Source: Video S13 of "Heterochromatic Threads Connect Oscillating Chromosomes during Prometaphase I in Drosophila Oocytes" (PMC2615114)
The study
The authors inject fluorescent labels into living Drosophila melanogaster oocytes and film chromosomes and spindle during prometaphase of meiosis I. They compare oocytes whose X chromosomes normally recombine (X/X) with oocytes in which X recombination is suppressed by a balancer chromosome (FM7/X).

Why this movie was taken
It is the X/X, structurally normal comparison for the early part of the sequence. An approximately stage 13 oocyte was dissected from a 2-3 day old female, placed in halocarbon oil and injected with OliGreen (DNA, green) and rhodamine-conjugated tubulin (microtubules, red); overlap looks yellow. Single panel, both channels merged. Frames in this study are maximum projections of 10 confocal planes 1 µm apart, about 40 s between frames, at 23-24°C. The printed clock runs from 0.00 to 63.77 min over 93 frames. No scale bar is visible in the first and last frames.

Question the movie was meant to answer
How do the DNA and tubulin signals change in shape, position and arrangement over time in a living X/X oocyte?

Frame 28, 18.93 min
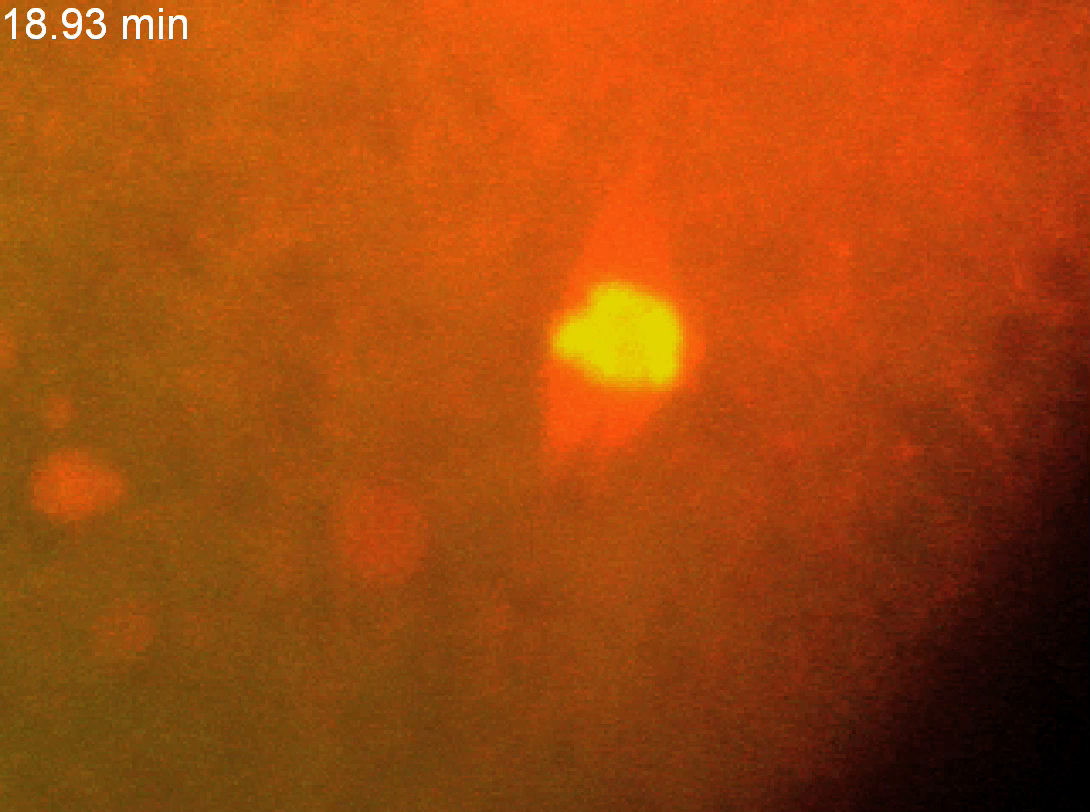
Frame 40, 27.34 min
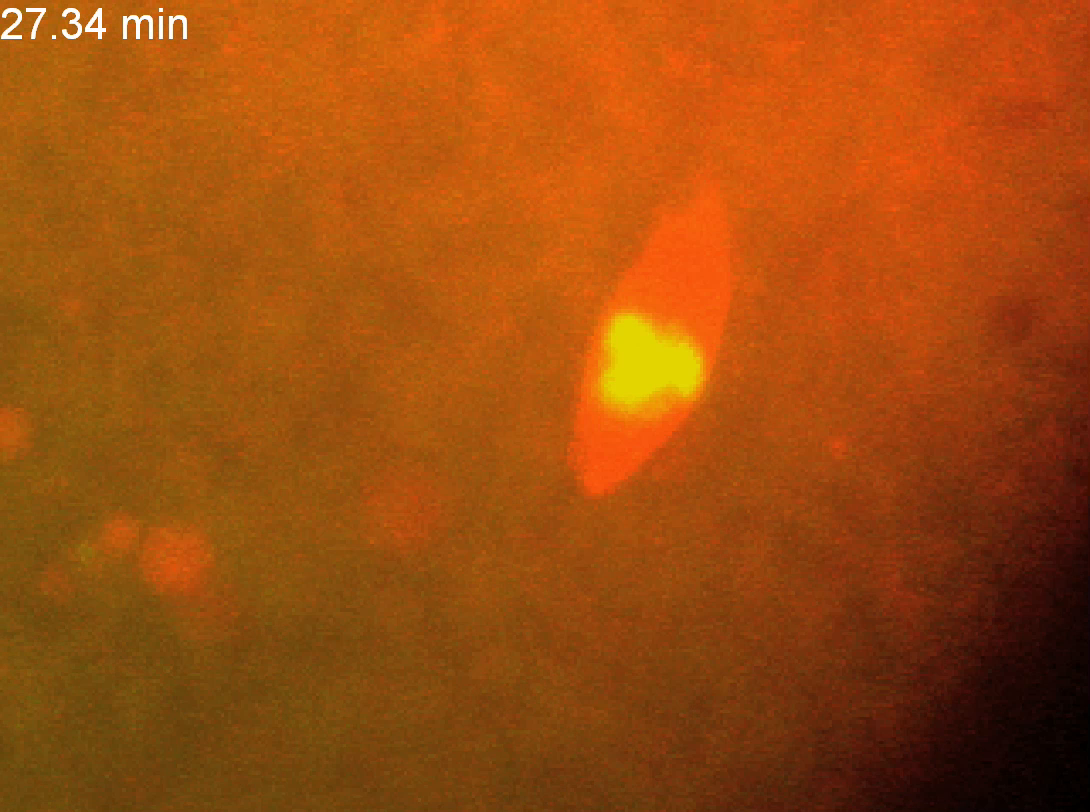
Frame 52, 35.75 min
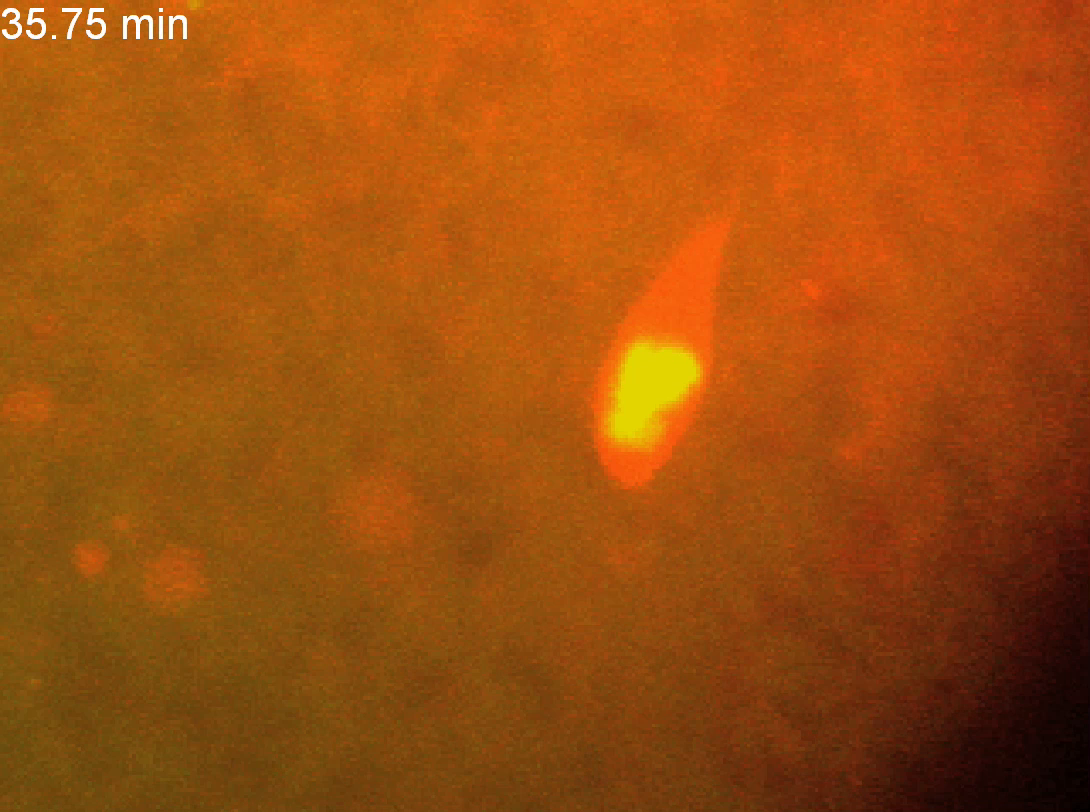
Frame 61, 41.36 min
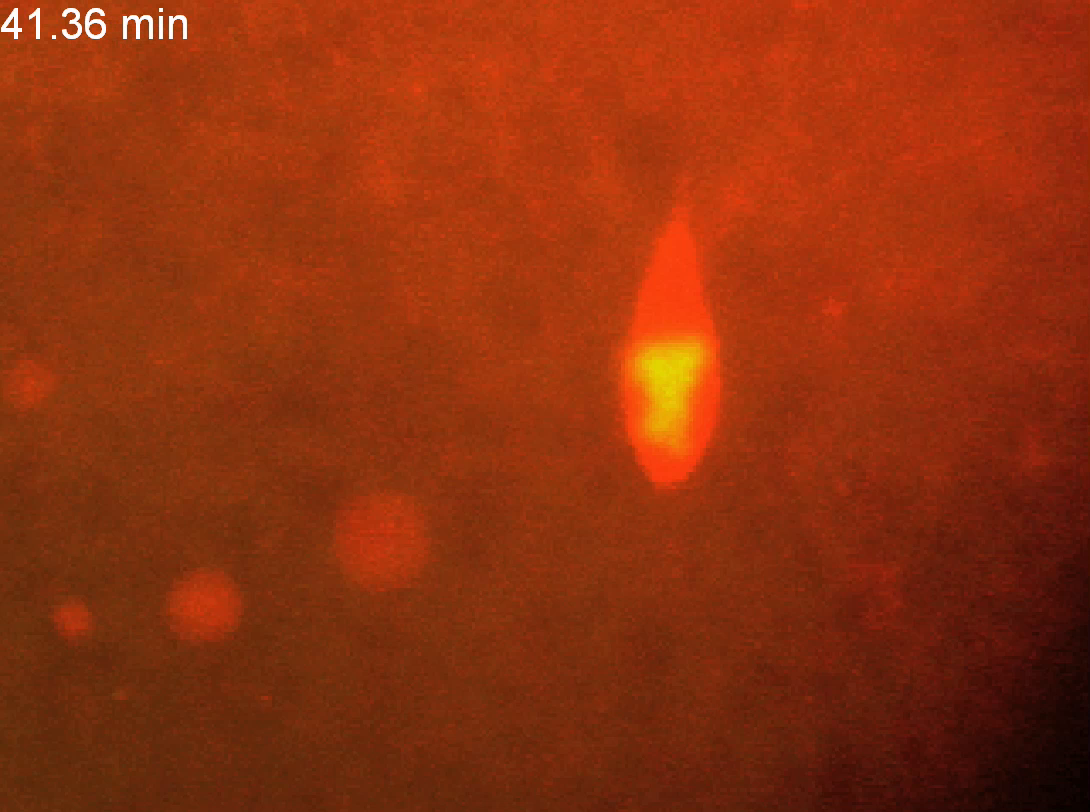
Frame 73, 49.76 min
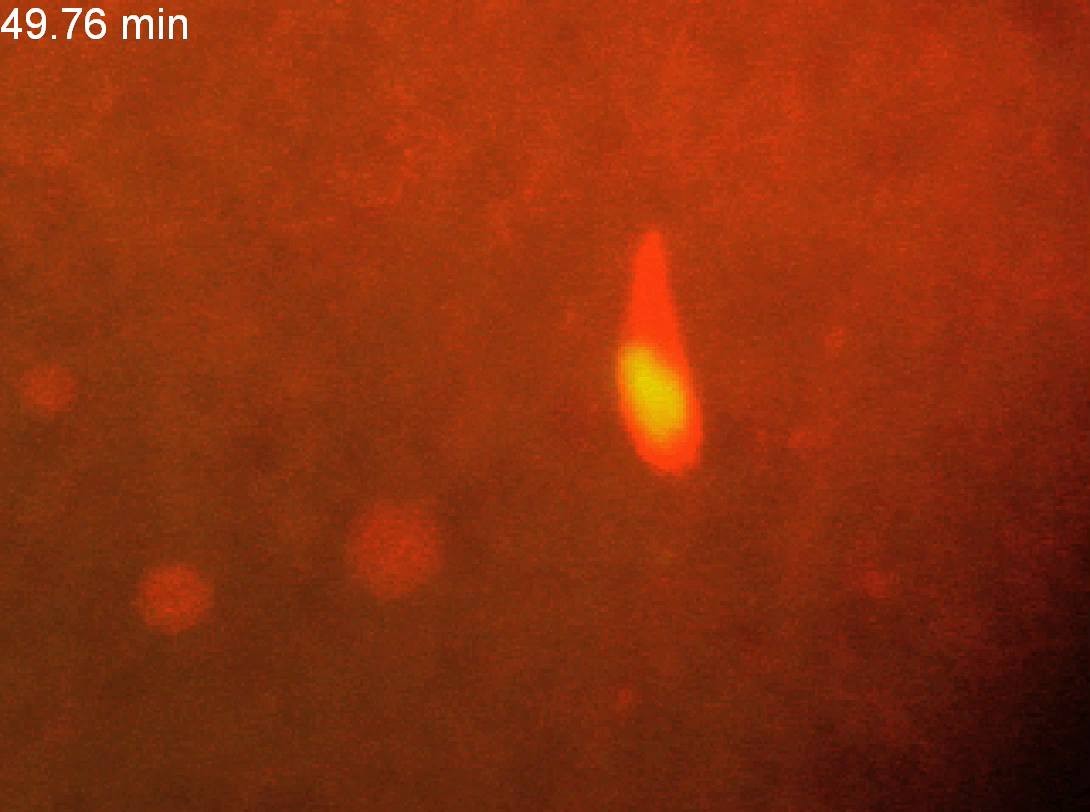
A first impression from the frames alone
Early assembly asymmetry predicts lasting spindle polarity: chromosomes settle toward the first-formed pole. Frames: the array that starts first becomes the short, blunt half. The half that starts later becomes long and tapered. Chromosomes shift toward the first pole at about 29-31.5 min and stay nearer it to the end. From about 43 min the widest tubulin region surrounds the chromosomes and the long half becomes a narrow shaft. Inference: an older array may capture more kinetochores or generate more poleward force, or chromosome-centred microtubule assembly may carry the thick part of the spindle along with the DNA. Projection tilt can distort relative lengths, but it does not readily explain the teardrop shape.

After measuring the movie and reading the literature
Lopsided fly egg spindle; early start predicts nothing proven
In one normal fly egg cell the chromosomes slid off-centre, leaving one spindle half about twice as long as the other, but the side that started to assemble first did not become the short side in either of two other egg cells (of a different genotype) that could be compared.

First, what cannot be shown. The claim that the first-formed side becomes the short side needs many X/X oocytes and 3D lengths. Neither exists here. The one available test, the paper's other two films that include assembly, came out against it: 0 of 2 agree.

What is in the movie (1 of 1 X/X oocyte). Microtubules first appear below the karyosome at 14.7 min; one frame (~0.7 min) later they are all round it. For roughly ten minutes the halves have similar lengths. The upper/lower ratio then rises from 1.04 at 28.4 min to 1.47 at 31.2 min, about 1.7 by 38 min and about 2.0 from 42 min to the end, and is never below 1.2 after frame 46. From frame 36 to 52 the chromosomes move 61 px along the axis relative to one droplet, the lower pole 4 and the upper 30: a shift of about 1.6 µm relative to the poles. Later, chromosomes and lower pole drift back relative to that droplet while the short half keeps shortening. The reader's visual description is therefore right, although the simple 'settling' lasts only part of the film.

Artefacts. Simple tilt shortens both halves of a straight spindle equally, so it does not create a 2:1 ratio. Loss of one pole outside the z-stack could; the blunt end is sharp, which argues against it but does not exclude it. Display settings change at frame 60 and make the teardrop more striking; the ratio was already 1.7.

The prediction. Agreement in one oocyte is a coin toss. In S1, tubulin appears first on the upper-left and that side becomes the longer half (median ratio 1.31-1.58, frames 44-84). In S2 onset is nearly simultaneous, the right half is longer at first, and bin medians are 0.91-1.01 from frame 64 on. Both are FM7/X, so a rule peculiar to X/X remains untested.

In print. The authors call S13 normal. Figure S1D appears to be this oocyte at about 29.5 min, already about 1.35:1 by eye and uncommented; S1E, another X/X panel, is near symmetric. The Figure 9 model draws equal halves. Text S1 was unavailable. Chromosomes are known to move along the axis before congressing in wild-type oocytes (PMC3681601). My searches found no paper on first-side prediction.

Verdict. Seen: a lasting lopsided spindle in one X/X oocyte. Inferred: ordinary positional variability. Cause untested. The first-pole rule is not supported.

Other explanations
(a) First-side memory (the finding): about 7%. For: side agrees in 1 of 1 X/X oocyte. Against: such agreement has a 50% chance probability; lead is one 42-s frame; halves about equal for roughly the next 10 min; 0 of 2 other oocytes agree.
(b) Tilt and optical truncation: about 18% as the main cause. Simple tilt does not explain it: orthographic projection of a straight spindle shortens both halves equally, so the ratio is preserved (geometry, not measured); total length does not correlate with ratio in frames 60-93 (r=0.03). Truncation of one pole by the ~9 µm z-stack could make a blunt short half. Against: the blunt end falls from 80% to 30% within 4-12 px (0.15-0.4 µm) in frames 63-93, needing a very steep cut. For: in-plane rotation (111 to about 83 degrees) makes 3D rotation plausible; total projected length falls about 20%; PMC3154956 blames poor focal planes for apparently monopolar spindles. Not excluded without z-slices.
(c) Display change at frame 60 or bleaching: about 5% as the cause; the ratio was already ~1.7 before frame 60.
(d) The reader's mechanisms (older array captures more kinetochores; chromatin-centred assembly carries the thick region): untested. Chromatin-centred assembly fits the wide region staying around the DNA but needs no memory of the first side.

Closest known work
Nearest: PMC3681601 (opened, passages). Live wild-type Drosophila oocytes: individual chromosomes move within up to 8 µm along the axis for about 30 min before congressing to the equator. Same: chromosomes leave the equator in prometaphase. Differs: no half-spindle ratio, no first-side test. What is left as new is only a quantified 2:1 half ratio lasting over 20 min in one X/X oocyte.
PMC3154956 (opened, passages): 'monopolar' (one pole focused, the other unfocused) in 3/44 prometaphase and 6/47 metaphase wild-type oocytes; in the prometaphase set non-bipolarity is attributed to poor focal planes. Nearest to one blunt pole; no order of appearance.
PMC3022845 (opened, passages): microtubules grow in all directions from the karyosome after small foci join it; no asymmetry rule found.
PMC10807755 (opened, passages): spindle actin; nothing on half-spindle asymmetry.
PMC6168254 and PMC5626551: search abstracts only; equatorial nucleation and Ncd, not pole order.

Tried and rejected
Early lower-half excess in frames 24-33 (ratio ~0.6) not taken as biological: upper side is near red saturation on brighter background, and the lower threshold gives 0.8-0.9. It is, however, opposite to the final asymmetry, so it does not help the claim.
A second landmark was sought: only one droplet could be followed long enough, and it was lost before frame 56, so pole-versus-DNA motion rests on one landmark. My first estimate of 2.5 µm was relative to the droplet; relative to the poles it is ~1.6 µm.
End-fall measurement unusable in frames 34-44 (low contrast), failed at the lower end in frame 60, and unreliable at the upper end before frame 74.
S2 single frames scatter (0.52-1.26 in frames 97-112 at the higher threshold), so its symmetry is a median statement; S1 falls below 1.2 in a few frames after 65.
S4, S7, S10 viewed but not measured: no assembly phase. Other movies not opened (five-movie limit).

